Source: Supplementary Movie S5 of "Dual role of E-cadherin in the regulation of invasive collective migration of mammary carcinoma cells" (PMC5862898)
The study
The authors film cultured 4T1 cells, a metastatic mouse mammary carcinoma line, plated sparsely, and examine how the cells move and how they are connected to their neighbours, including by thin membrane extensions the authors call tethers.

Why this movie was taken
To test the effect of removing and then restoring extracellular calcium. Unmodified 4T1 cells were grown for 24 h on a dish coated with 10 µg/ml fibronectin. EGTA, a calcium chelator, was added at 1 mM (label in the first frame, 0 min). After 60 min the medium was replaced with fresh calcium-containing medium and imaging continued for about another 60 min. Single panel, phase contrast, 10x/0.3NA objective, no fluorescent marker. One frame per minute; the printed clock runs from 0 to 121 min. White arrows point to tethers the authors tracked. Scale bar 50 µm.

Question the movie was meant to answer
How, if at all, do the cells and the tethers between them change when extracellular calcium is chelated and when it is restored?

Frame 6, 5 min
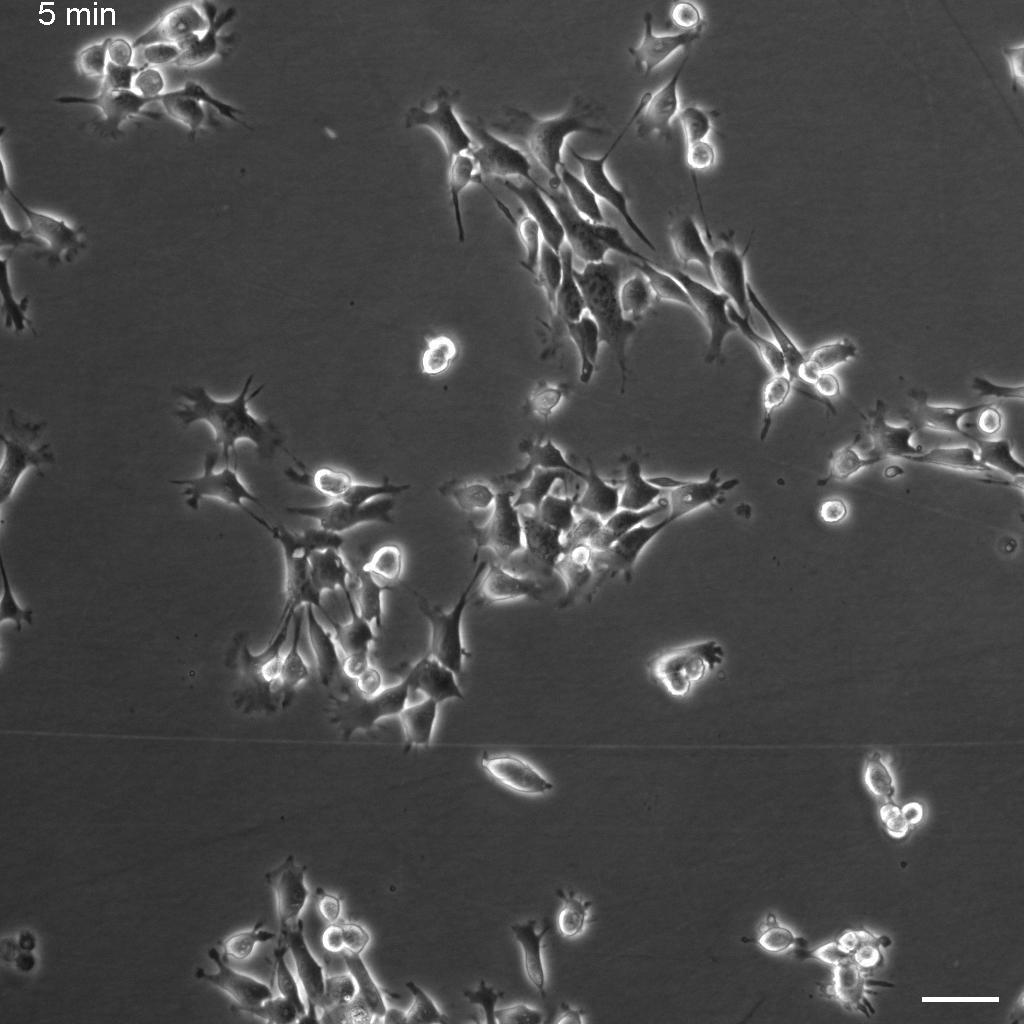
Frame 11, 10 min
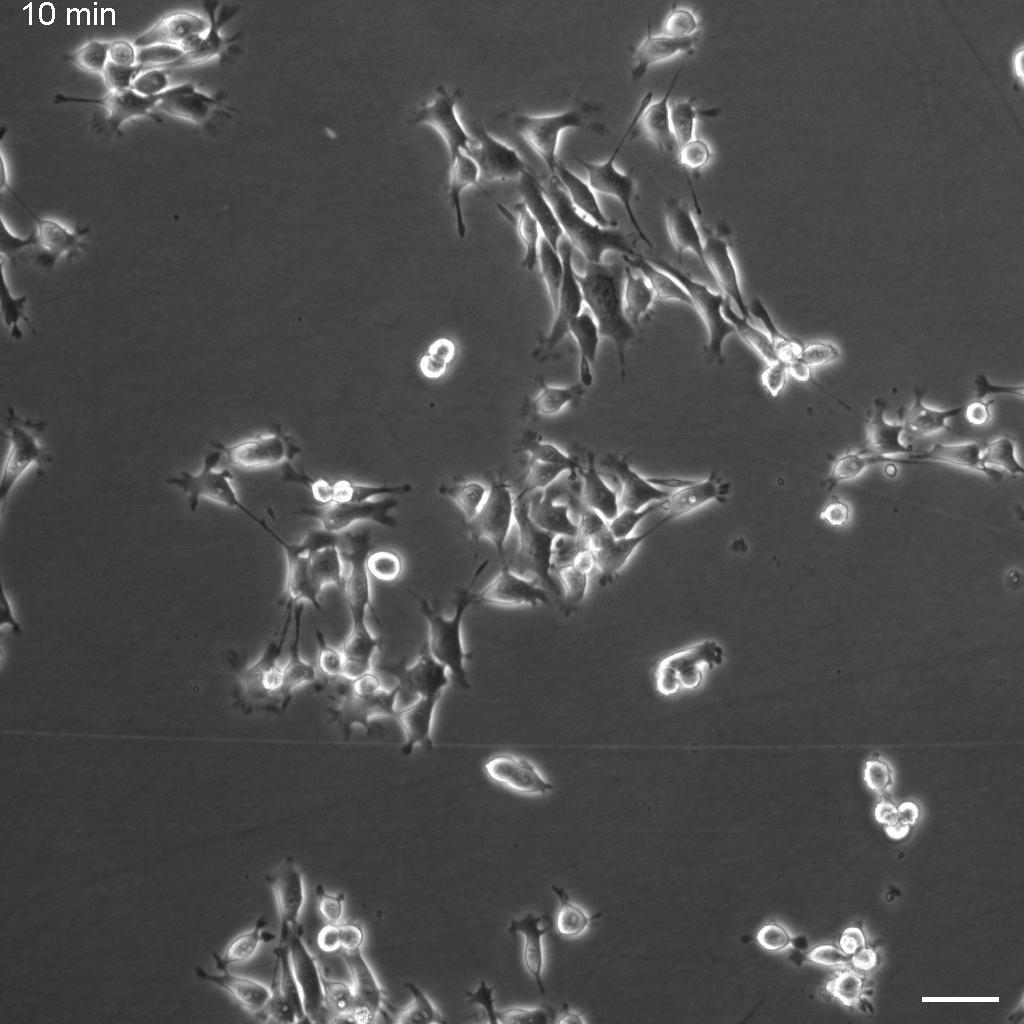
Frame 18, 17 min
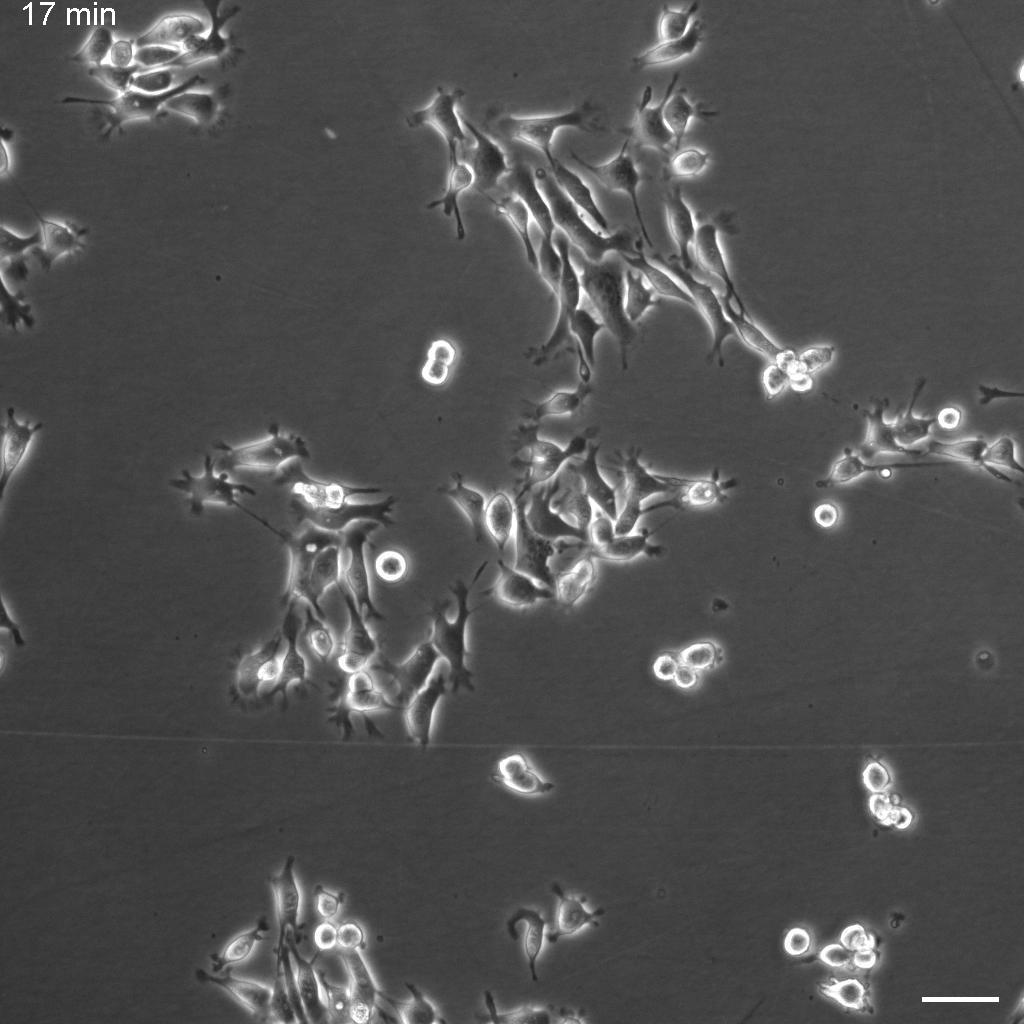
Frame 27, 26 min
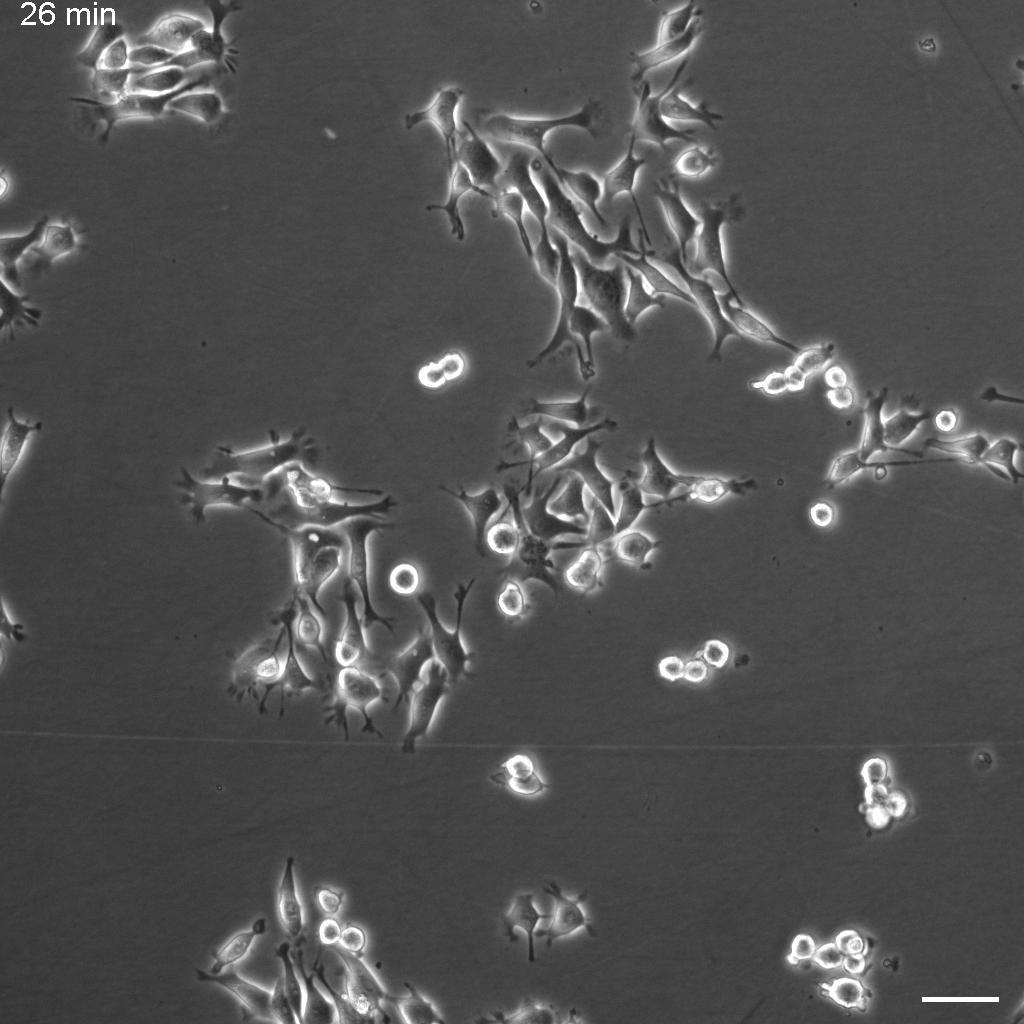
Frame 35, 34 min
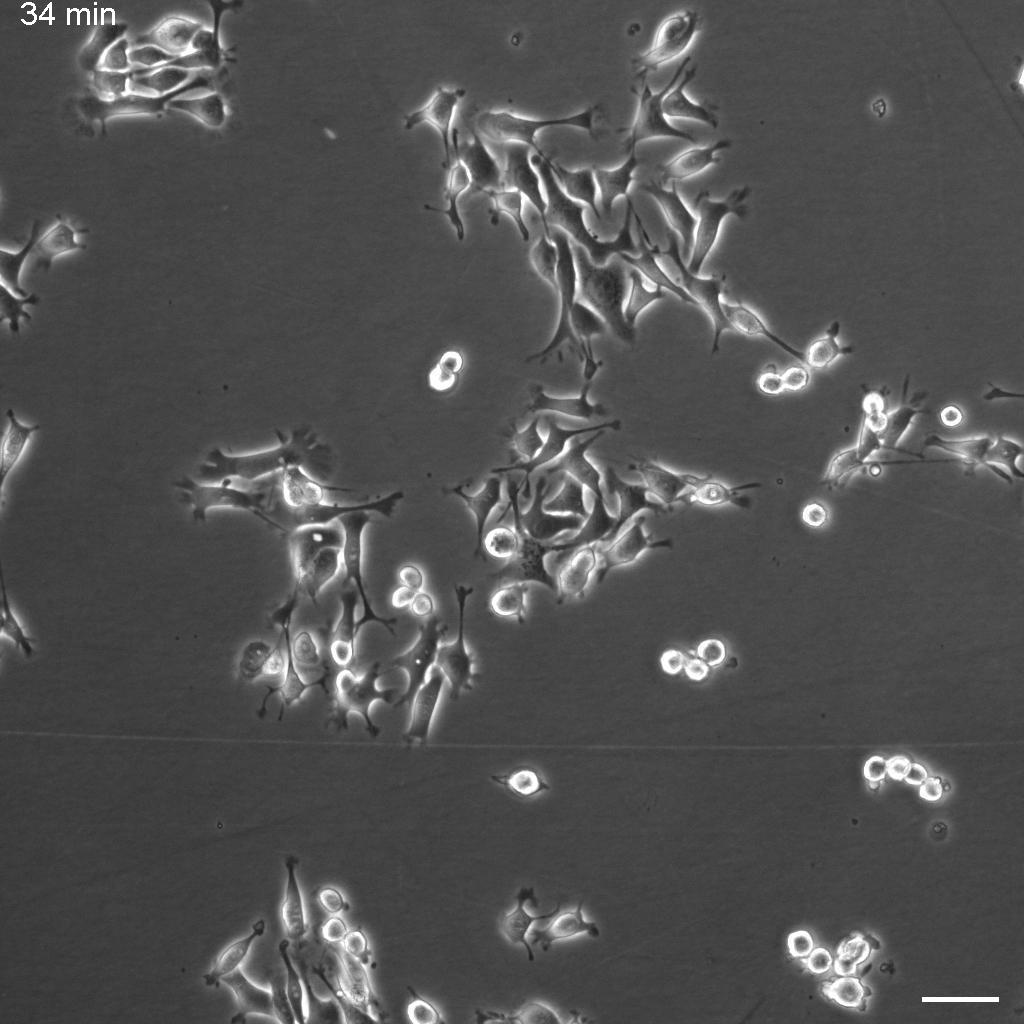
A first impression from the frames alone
Apparent daughter cells stay round for a long time in low calcium, but flatten within tens of minutes when division or recovery occurs in restored calcium. Seen: the isolated cell is two-lobed by 2-10 min and remains two bright spheres without visible spreading until it is lost at the medium change. The pair on the left-hand island, cleaved by about 7-10 min, also stays largely round through 60 min. The central pair, two by 41 min, is still round at 61 min; one member flattens by about 72 min and the other by about 82 min. In contrast, the sphere that becomes two at about 82 min, with calcium back, has one flattening daughter by about 100-104 min and both flattened by about 114 min. Some non-dividing cells did respread during chelation. Inference: building new matrix grip after division may need extracellular calcium more than keeping or extending existing grip does. The notes describe these divisions separately but do not compare them.

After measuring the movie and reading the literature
Cells dividing in calcium chelator reflatten late
Two of three ordinary pairs of cancer cells that split while calcium was chelated were still round after 50 to 58 minutes, but too few divided and undivided cells can be compared to say that newly divided cells have a special need for calcium.

Three tests that would settle the cause are missing: a mock medium exchange, magnesium add-back, and DNA or adhesion markers. Only shapes and times are seen here.

When these tumour cells divide they round up, split and flatten again. The first reader proposed that flattening after division needs extracellular calcium more than ordinary grip does. Three two-way pairs in EGTA can be followed. The isolated pair is two-lobed within 2 min of EGTA and stays a loose doublet, its bright area unchanged, until it is lost at the wash. The pair on the left island was still round at 60 min, but one of its two daughters had partly flattened for about 20 min and then rounded again. The third pair split at about 41 min and spent only 20 min in EGTA; its daughters flattened about 30 and 41 to 48 min after splitting. A fourth event, not in the finding, is a sphere that becomes three lobes at about 28 min; one sphere in that clump is still round an hour after calcium returned. Restored calcium offers a single division, taking about 18 to 30 min.

In about 7 to 8 calcium-containing 4T1 divisions from two other movies, daughters took about 20 to 50 min, isolated pairs being slowest. Two of three EGTA pairs therefore outlast the range, the isolated one modestly and the other only if its transient flattening is ignored. Five E-cadherin-depleted divisions took about 15 to 40 min, against a cadherin explanation.

Is this special to division? Cells without visible division are mixed. Three fit a general effect: one spread cell rounded in EGTA, one sphere stayed round and spread soon after calcium returned, and one, followed only from frame 55, did likewise. Two go against: they regained spreading during EGTA, one of them only for a time. Recovery after the medium change ranges from about 5 to over 60 min. The rise in refractile area is modest once the darker first frame is set aside (2.19% to 2.99%), and its fall is confounded by washing.

The paper reports EGTA-induced contraction and shows this field in Fig S3A, but plots tethers only. Rounding of undivided cells after de-adhesion is published. Two papers warn against a simple integrin account: with magnesium present calcium can lower adhesion, and EGTA has been used as integrin-sparing.

A general loss of spreading remains the best account, at about 60%; a division-specific need, at about 15%, is neither shown nor excluded.

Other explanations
(a) Making new grip after division specifically needs extracellular calcium: about 15%. For: pair 1 shows no spreading for 58 min (2 of 2 daughters), while 2 undivided cells respread in EGTA. Against: 1 of 2 daughters in pair 2 and 1 lobe of the three-way event began to spread in EGTA, and 3 undivided cells rounded or stayed round.
(b) Ordinary slow respreading of isolated pairs (35-50 min in controls) and daughters sitting on other cells without access to fibronectin (pair 2): about 20%, and probably a contributor to the best explanation too.
(c) Abnormal or dying daughters: about 5%; plausible for the three-way clump, one member of which stays round for 60 min in calcium.
(d) Loss of E-cadherin alone: unlikely, since 5 shEcad divisions protruded or spread in about 15-40 min.
(e) Medium-change effects (flow, fresh serum, pH) on recovery: not excluded. Washing removed pair 1 and other round cells, selecting those scored afterwards.

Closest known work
Nearest: PMC10165398 (opened, passages). Same: undivided HeLa cells actively round after partial de-adhesion, including slow detachment by EDTA. Differs: EDTA also binds magnesium; daughters dividing in chelator are not treated in the passages read. Left as new: only a few timings of 4T1 daughters in EGTA.

PMC4094514 (opened, passages): removing cations lowers fibroblast adhesion strength on fibronectin and reduces cell and focal-adhesion size; but with magnesium constant, calcium above 1 uM lowered adhesion, which speaks against calcium loss alone weakening grip.

PMC10104879 (opened, passages): mitotic cells bind matrix by integrins without reinforcing or spreading; it describes EGTA as curbing cadherins while maintaining integrin function, which also speaks against a simple integrin account.

PMC3742740, PMC4571092, PMC5058720 (abstracts in search only): integrin adhesion in cytokinesis.

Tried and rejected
Automatic division detection missed most clustered divisions and gave false positives, so strips were read by eye. The dark-protrusion metric failed its positive control shCon8. MCF10A gave no detections. One recovery strip was mis-centred (a check row 2) and the tracker lost the undivided right sphere at once, so that cell rests on images only. My first reading that recovery follows the calcium clock in all cells was dropped: recovery ranges from about 5 to over 60 min. My first count of two lower-field undivided cells was cut to one.

